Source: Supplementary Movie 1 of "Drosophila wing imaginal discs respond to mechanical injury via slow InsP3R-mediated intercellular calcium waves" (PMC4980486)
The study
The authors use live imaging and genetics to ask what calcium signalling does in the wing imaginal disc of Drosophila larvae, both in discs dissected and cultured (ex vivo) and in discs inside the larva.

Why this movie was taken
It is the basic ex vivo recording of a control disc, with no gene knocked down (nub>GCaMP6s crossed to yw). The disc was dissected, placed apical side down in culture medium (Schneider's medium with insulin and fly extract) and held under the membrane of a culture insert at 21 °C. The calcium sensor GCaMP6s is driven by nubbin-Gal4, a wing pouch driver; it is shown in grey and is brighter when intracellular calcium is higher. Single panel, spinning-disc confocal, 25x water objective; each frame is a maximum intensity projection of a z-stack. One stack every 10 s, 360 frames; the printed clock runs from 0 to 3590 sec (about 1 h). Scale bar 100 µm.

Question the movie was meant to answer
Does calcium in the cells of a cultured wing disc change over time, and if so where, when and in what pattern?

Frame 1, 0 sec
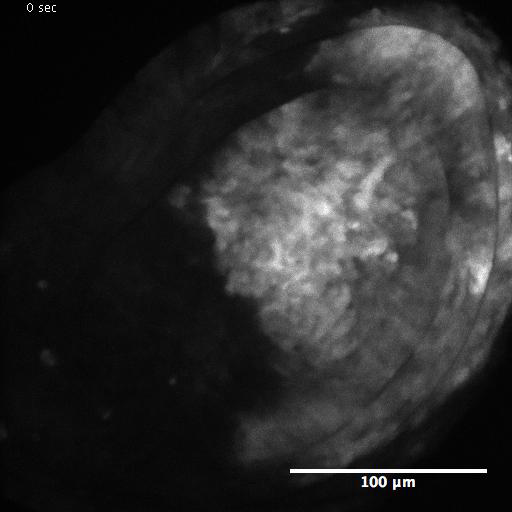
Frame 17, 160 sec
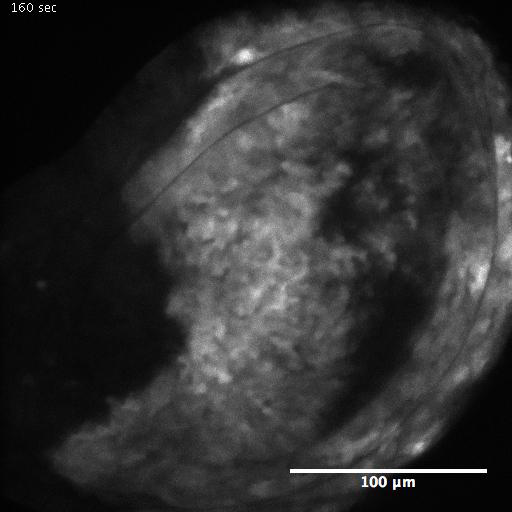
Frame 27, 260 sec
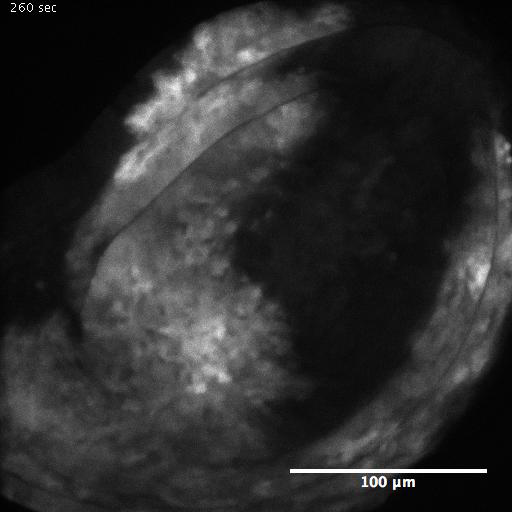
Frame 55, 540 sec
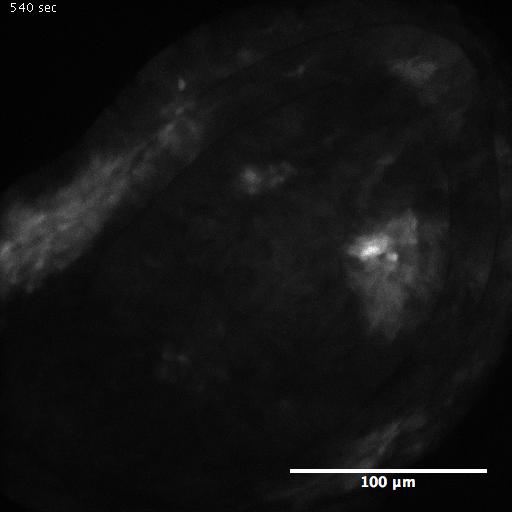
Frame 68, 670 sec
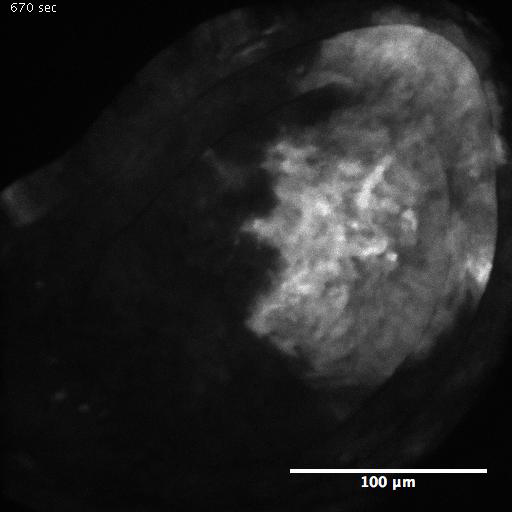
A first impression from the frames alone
The wave reaches the same mid-pouch position about every 12 minutes, although the times at which waves begin are irregular. Seen: at 0, 710, 1430, 2150, 2870 and 3590 sec the front stands at nearly the same place in the central pouch. These six views are 710-720 s apart. The noted onsets at the initiating side are far less even (about 490, 1260, 1880, 2400 and 3260 sec; intervals of about 770, 620, 520 and 860 s). Waves that started early (fourth, fifth) stalled or crept, while the late sixth ran fast at 0.6-0.9 µm/s. Inference: the central tissue may set the rhythm by its own recovery or a shared drive. The initiating side would only start waves, which wait until cells ahead are ready. This differs from a simple pacemaker, whose timing errors would be carried into the pouch.

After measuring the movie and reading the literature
Calcium waves keep steadier time away from source
In one cultured fly wing disc, five calcium waves started at uneven intervals at one edge but reached the middle of the wing pouch about every 11.7 minutes, because waves that started soon after the last one took longer to arrive.

Limits first: this is one disc and five wave passages, and no other movie opened can repeat the test (0 of 4). No tissue was isolated or stimulated, so cause is inferred.

What is seen: waves begin at one edge of the pouch 782, 614, 577 and 765 s apart (SD 104 s; 62 s with the strictest criterion), yet cross the middle with a scatter of 13-34 s around 700 s. The middle was steadier than the edge in 12 of 12 ways of defining them, and 141 of 143 mid-pouch tiles had less scatter than the median edge tile. Leaving out any wave does not change this. If starts and travel times were unrelated, scatter should grow to 107-152 s; shuffling gives p <= 0.05 in 8 of 12 definitions (range 0.008-0.075).

The middle is steadier because travel time makes up for the start: waves starting 362-449 s after the last mid-pouch passage took 287-315 s, the one starting after 585 s took 146 s. This is arithmetic kin of the low scatter, not separate evidence. Travel also lengthened over the hour, and with that trend removed the link stays negative in only 9 of 12 definitions.

Independent support for gradual local readiness comes from small flashes that do not become sustained. Far from any active tissue (more than 45 µm), 0 of 140 occurred in the first half of the local rest period and 136 in its last 40%. I therefore favour coupled excitable tissue that lets the front through only as it becomes ready. Against a simple version, how long calcium had been low did not predict front speed, and the sixth wave was slow after the longest rest, contrary to the reader. Strongly coupled local oscillators remain possible; fully independent ones fit poorly with loss of waves without Inx2.

The source paper reports a relatively constant period, and Supplementary Fig. 1E and J plot a one-cell trace with even pulses and a whole-pouch trace, probably of this disc. It does not compare edge with middle. Balaji et al. (PMC5317010) measured interval scatter at grid points and proposed refractory, coupled cells. What is left as new is the ordering of scatter by distance from the origin, a modest extension.

Decisive test: map interval scatter from origin to far margin in many control discs, and impose early waves at the edge by local IP3 release.

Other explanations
1. Pouch cells are local ~700 s oscillators, coupling setting the order (about 20%). FOR: near-constant local intervals; a few foci ignite far ahead (2 at 53 µm, 1 at 39 µm), but 27 of 30 listed foci in waves 2-6 lie within 25 µm of active tiles. AGAINST in fully independent form: Inx2 loss abolishes waves (Fig. 2f-h). Strong coupling cannot be separated from excitability here.

2. Edge pacemaker plus travel times unrelated to the start (about 10%). AGAINST: shuffles expect mid SD of about 107-152 s against 31-34 s. Not excluded: p > 0.05 in 4 of 12 definitions.

3. Progressive slowing through the hour happens to offset early starts (about 5%). FOR: travel rises with wave number, r 0.68-0.87. AGAINST: steady slowing alone leaves seed scatter intact; it must coincide with the starts.

4. Seed onset poorly defined by flickers, or entry from the hinge (wave 5) (about 5%). FOR: seed SD falls from 104 to 62 s with a stricter criterion. AGAINST: still above every mid band.

5. Coincidence of the frames compared, duplication or drift: excluded by full-frame measurement.

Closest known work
PMC5317010, Balaji et al. 2017 (opened; passages read; figures not viewed): nearest. Same tissue and fly-extract waves; regular oscillations, wave origins usually near one place per disc, inter-spike interval SD at 15-25 grid points in three discs, and a model with a refractory state plus gap-junction coupling and possibly hard-wired frequency. Left as new: interval scatter ordered by distance from the origin, and longer travel for waves that start early. Grid points were compared with average interval, not position, in the passages read.

PMC8601605 (opened): initiator and standby cells. Same division of starter and follower; no downstream removal of timing error in the passages read.

PMC2098868, retinal waves with activity-dependent refractory periods (not opened, abstract start): related principle, other tissue. PMC6312409, periodic cochlear waves (not opened).

PMC4980486: source (opened). That closely following waves slow in excitable media is established general knowledge.

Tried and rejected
Coincidence of six frames: rejected. Off-to-on rest as speed control: no relation. Seed interval alone as predictor of travel: only r about -0.5. Lead link as independent proof: rejected, it restates the low mid SD and weakens on detrending. One earlier lead-slope permutation gave p = 0.075. Fast sixth wave: not reproduced. Nearness of the front as the whole cause of late flashes: rejected by the >45 µm subset. Middle band at the 10% threshold gave one false split (SD 286 s) and was not used. Clone movie as repeat: no support. Far-side SD rise: small (40 against 35 s by tile), not claimed.

